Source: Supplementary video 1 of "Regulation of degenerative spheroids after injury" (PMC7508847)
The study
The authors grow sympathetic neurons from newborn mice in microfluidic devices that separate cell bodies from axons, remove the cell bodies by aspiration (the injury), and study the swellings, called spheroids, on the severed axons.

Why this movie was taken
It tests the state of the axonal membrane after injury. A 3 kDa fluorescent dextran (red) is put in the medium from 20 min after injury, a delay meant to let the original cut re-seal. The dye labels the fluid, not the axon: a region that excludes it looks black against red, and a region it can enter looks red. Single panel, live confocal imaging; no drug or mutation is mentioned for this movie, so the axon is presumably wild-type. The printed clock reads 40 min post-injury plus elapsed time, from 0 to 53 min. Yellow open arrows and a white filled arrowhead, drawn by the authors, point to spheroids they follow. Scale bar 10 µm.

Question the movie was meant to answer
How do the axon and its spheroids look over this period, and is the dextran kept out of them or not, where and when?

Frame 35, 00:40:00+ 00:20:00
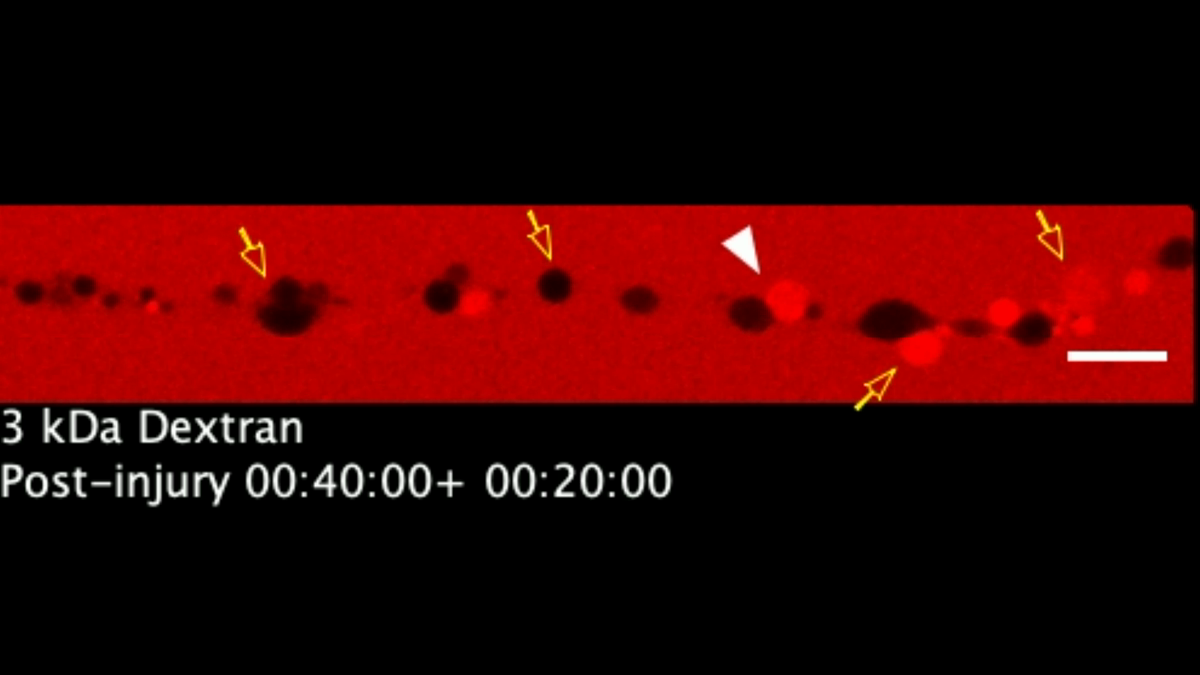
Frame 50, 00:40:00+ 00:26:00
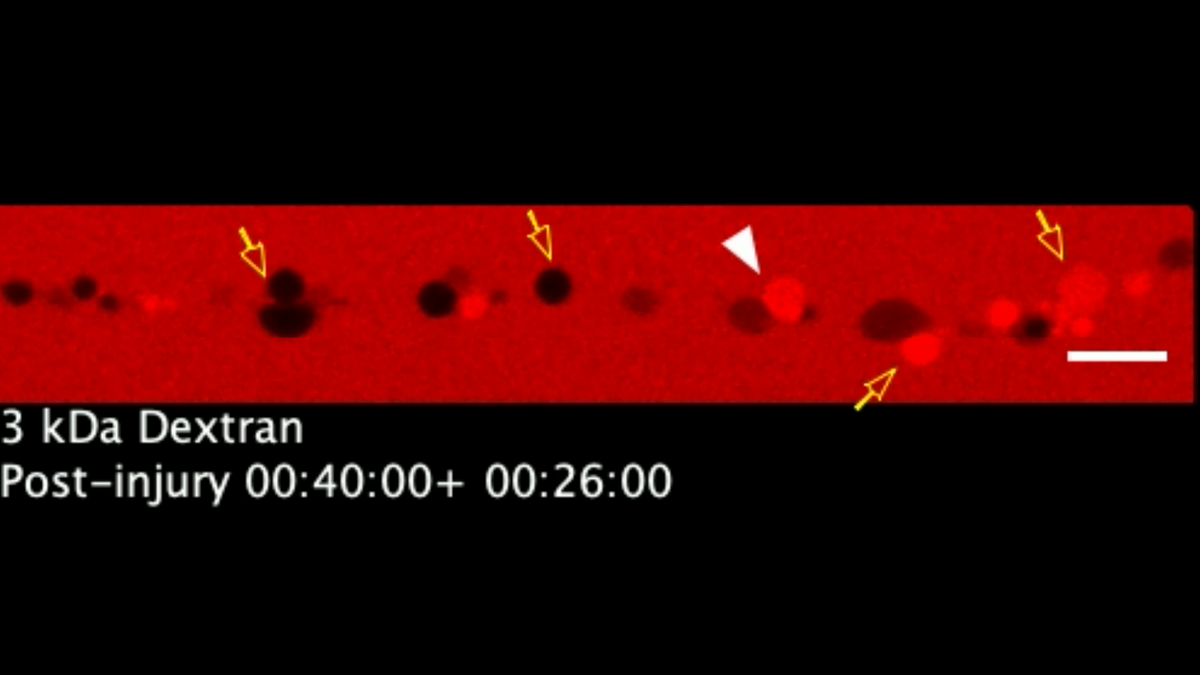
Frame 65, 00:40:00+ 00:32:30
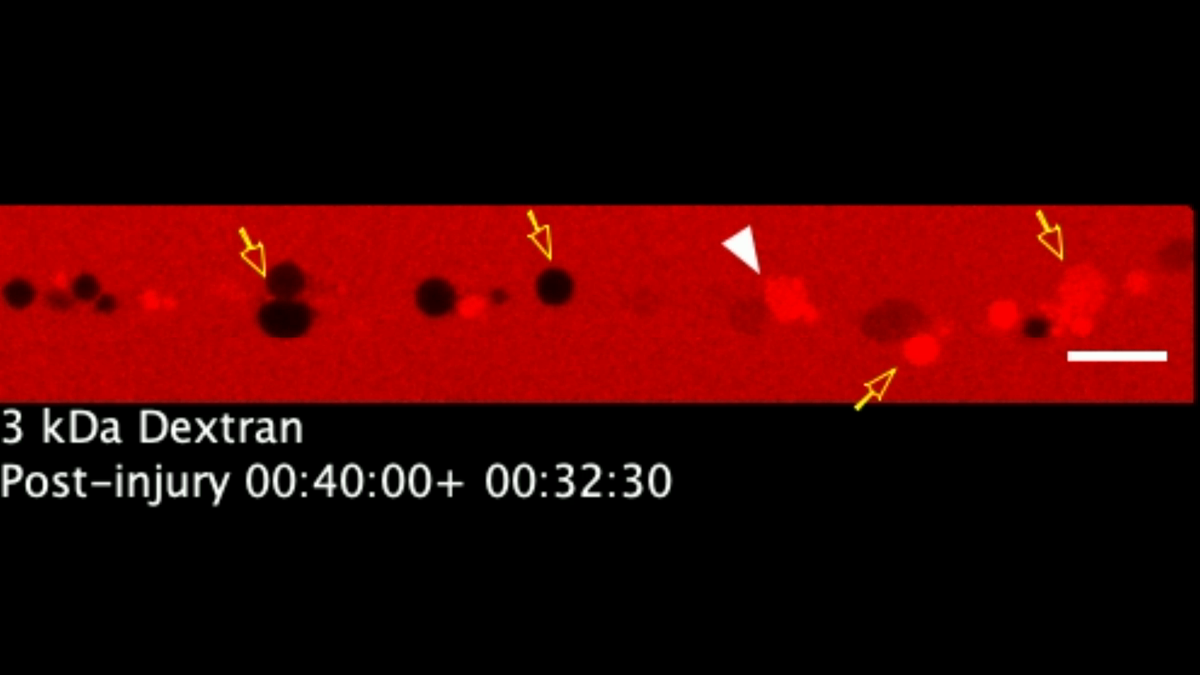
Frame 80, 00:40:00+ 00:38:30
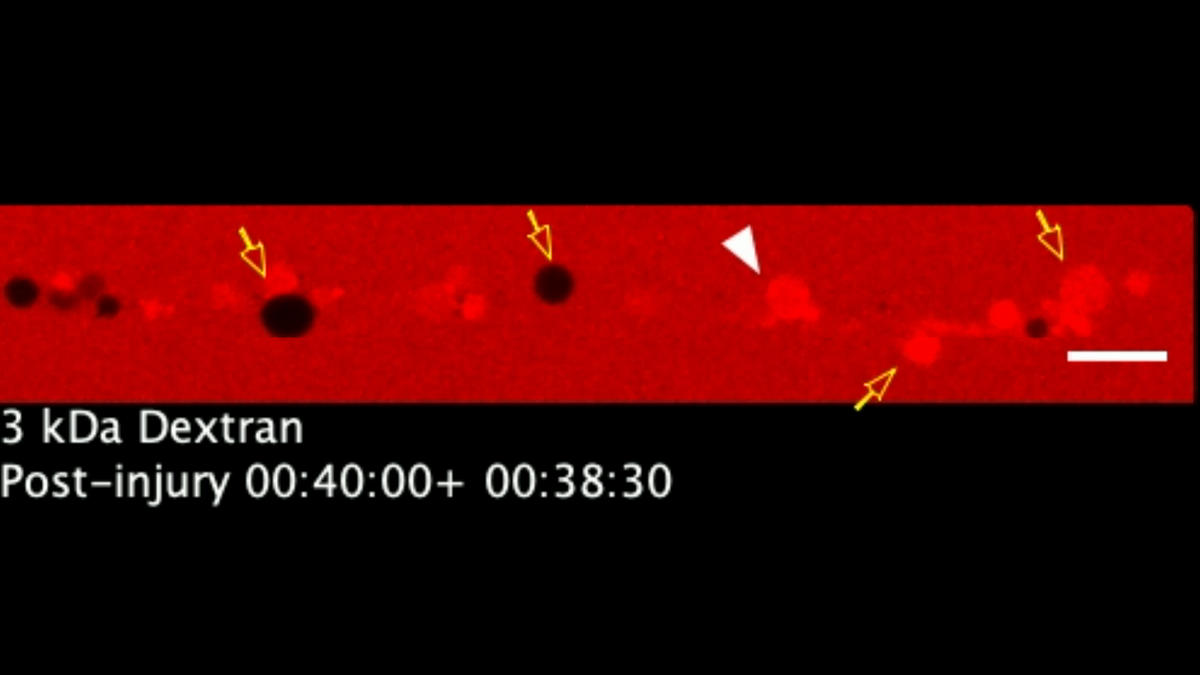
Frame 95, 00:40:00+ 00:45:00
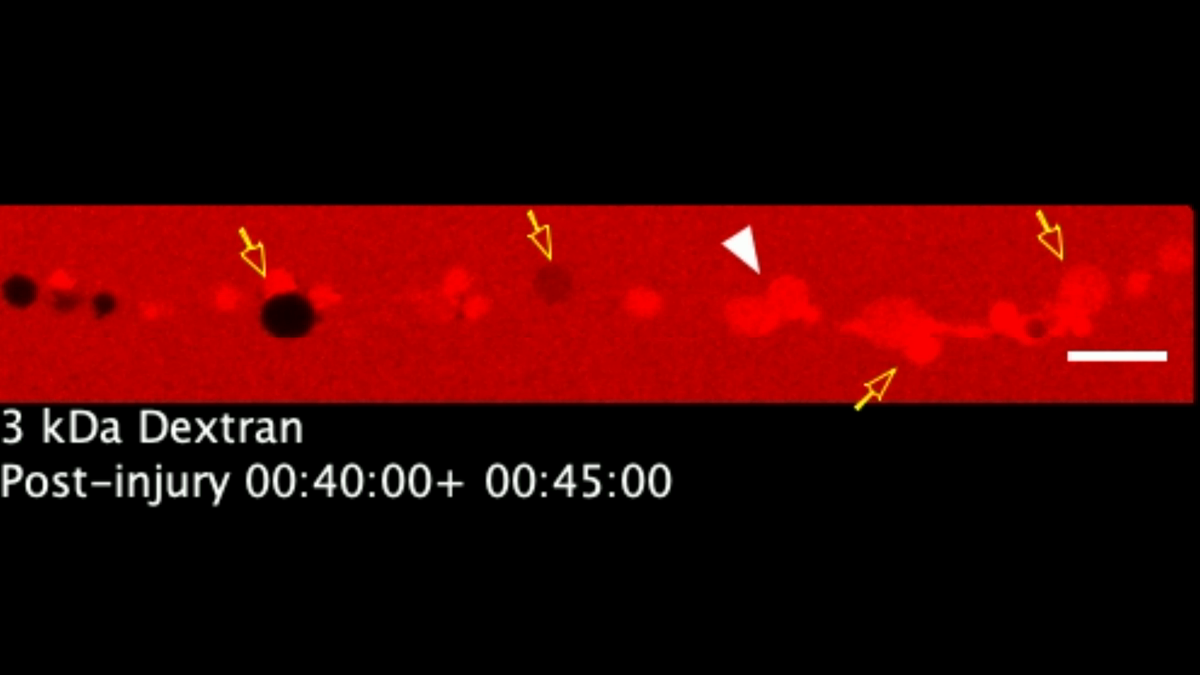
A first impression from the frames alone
The bodies that start leaking together are in-line, spindle-like swellings, while side-hanging spheres fail singly. Seen: the bodies that pale together from about 20:00 to 21:30 are mostly oval and lie in line with the shaft. The elongated bead between the large oval and the nearby pair also pales from about 20:00 and is nearly gone by 28:30, so it looks like a fifth member. Apart from bodies already filled or small ones still dark, the set occupies one stretch of axon. All of them fill slowly and keep their outline. The abrupt fillers (lower arrowed spheroid, upper sphere of the pair, arrowed cluster's upper body) are round and bulge sideways or touch a neighbour. Round bodies can also leak slowly (rightmost and middle arrowed). Inference: in-line swellings may still share one lumen fed by a distant opening, while side spheres are pinched off and depend on their own membrane. This would explain the shared onset and the weak dependence on volume.

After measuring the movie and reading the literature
Linked swellings leak together; rounder ones differ
In one severed mouse axon, nine mostly oval swellings let dye in slowly, eight of them starting within a few minutes of each other, while rounder neighbours filled at other times or stayed sealed; whether the two kinds are truly separate compartments was not tested.

Sharing of one lumen was not tested and cannot be in this movie: there is no internal dye, no bleaching and only one axon.

What is seen is two patterns of dextran entry. Nine swellings pale slowly, and eight of the nine begin between 16.0 and 19.3 min on the movie clock, about 56-59 min after injury; the ninth, E, lags. They spread over 95 µm, not just the right half. The clustering survives a scan over window widths (p=0.01-0.027). The slow rise takes 9-17 min. Of eleven other scored bodies, five fill almost at once, one jumps after a brief paling, and five take 3-9 min.

Shape goes with this only in part. Eight of nine slow bodies and four of eleven others have aspect ratio 1.2 or more (p about 0.02, not blind). S285low is elongated yet stays dark. Position beside the shaft fails as a predictor (p=0.94), and over all bodies aspect ratio does not predict rise time (p=0.18). Nor do the others fail strictly singly: five begin at 34.5-39.4 min. Small bodies added later mostly fit one group, but x65 and x168 do not.

Two of my earlier supports weakened on checking. Shaft fading clearly speeds up at 14-15 min in only two of five gaps, both beside swellings. Size-independent filling holds for linear slopes (exponent 0.06) but not exponential rates (-0.26, range -0.56 to -0.12), which fit each body leaking through its own surface.

I still slightly favour two compartments (45%), because rounder bodies and a dark core inside E stay black while adjoining material pales, and a bright shaft later joins C, D and E. A common trigger acting on each membrane is nearly as likely (40%). One distant opening is not supported. Drift is excluded by steady black and bright bodies, although a disturbance at frames 39-41 sharpens the visual impression.

The source paper says the axoplasm begins to fill after 50 min. Its Fig. 4f wild-type panel appears to be this movie and shows the half-pale swellings without comment. Fig. 3b and the Sarm1-/- panel show red shafts beside black spheroids. It scores spheroids as positive or negative. Ko et al. describe bursting swellings. What is left as new is the separation of filling patterns in one axon; the group's 2019 paper could not be opened. Bleaching cytosolic GFP in an oval and a round swelling before entry would decide.

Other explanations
1. Common axon-wide trigger, each body leaking through its own membrane: small pores in oval bodies, rupture in round ones. For: near-shared onset; exponential size exponent -0.26, containing -0.33; second group of failures at 34.5-39.4 min. Against: E's dark core inside a paling body; red shafts beside black spheroids. About 40%; only bleaching separates it from the lead.
2. Shaft thinning and shrinkage of small left bodies read as entry. Likely contributes (x318 shrinks); cannot explain bodies that end brighter than medium. About 7%.
3. Chance clustering. p=0.01-0.027 with window scan. About 5%.
4. Focus drift or display. Disturbance at frames 39-41 sharpens the look; always-dark and always-bright bodies are otherwise steady. Under 3%.

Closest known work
Nearest: PMC7508847 (source, opened): same assay, axoplasm filling after 50 min, spheroid rupture, and a still of these half-pale bodies (Fig. 4f). New here: filling curves that separate a slow near-synchronous set from other failures, and a weak link to shape.
PMC8612704 (opened, passages): 3 kDa dextran excluded from swollen axons, later puncta in GFP-free fragments, read as bursting swellings; no shape or shared-filling comparison there.
PMC11581001 (opened, passages): same SCG devices; spheroids in vitro mostly disappear uniformly; no obvious relation of fate to location or size in vivo.
PMC6880466 (same group, 2019): could not be opened, an unchecked lead that could reduce novelty.

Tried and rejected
Side position as predictor: p=0.94. Right-half-only set: rejected. Shaft onset in most gaps: withdrawn, 2 of 5 clear. Size-independent filling as proof of a shared lumen: withdrawn, since the linear and exponential measures disagree. Single travelling front: not established. Progressive focus drift: rejected. Plateau and 90% times: not used because of clipping.

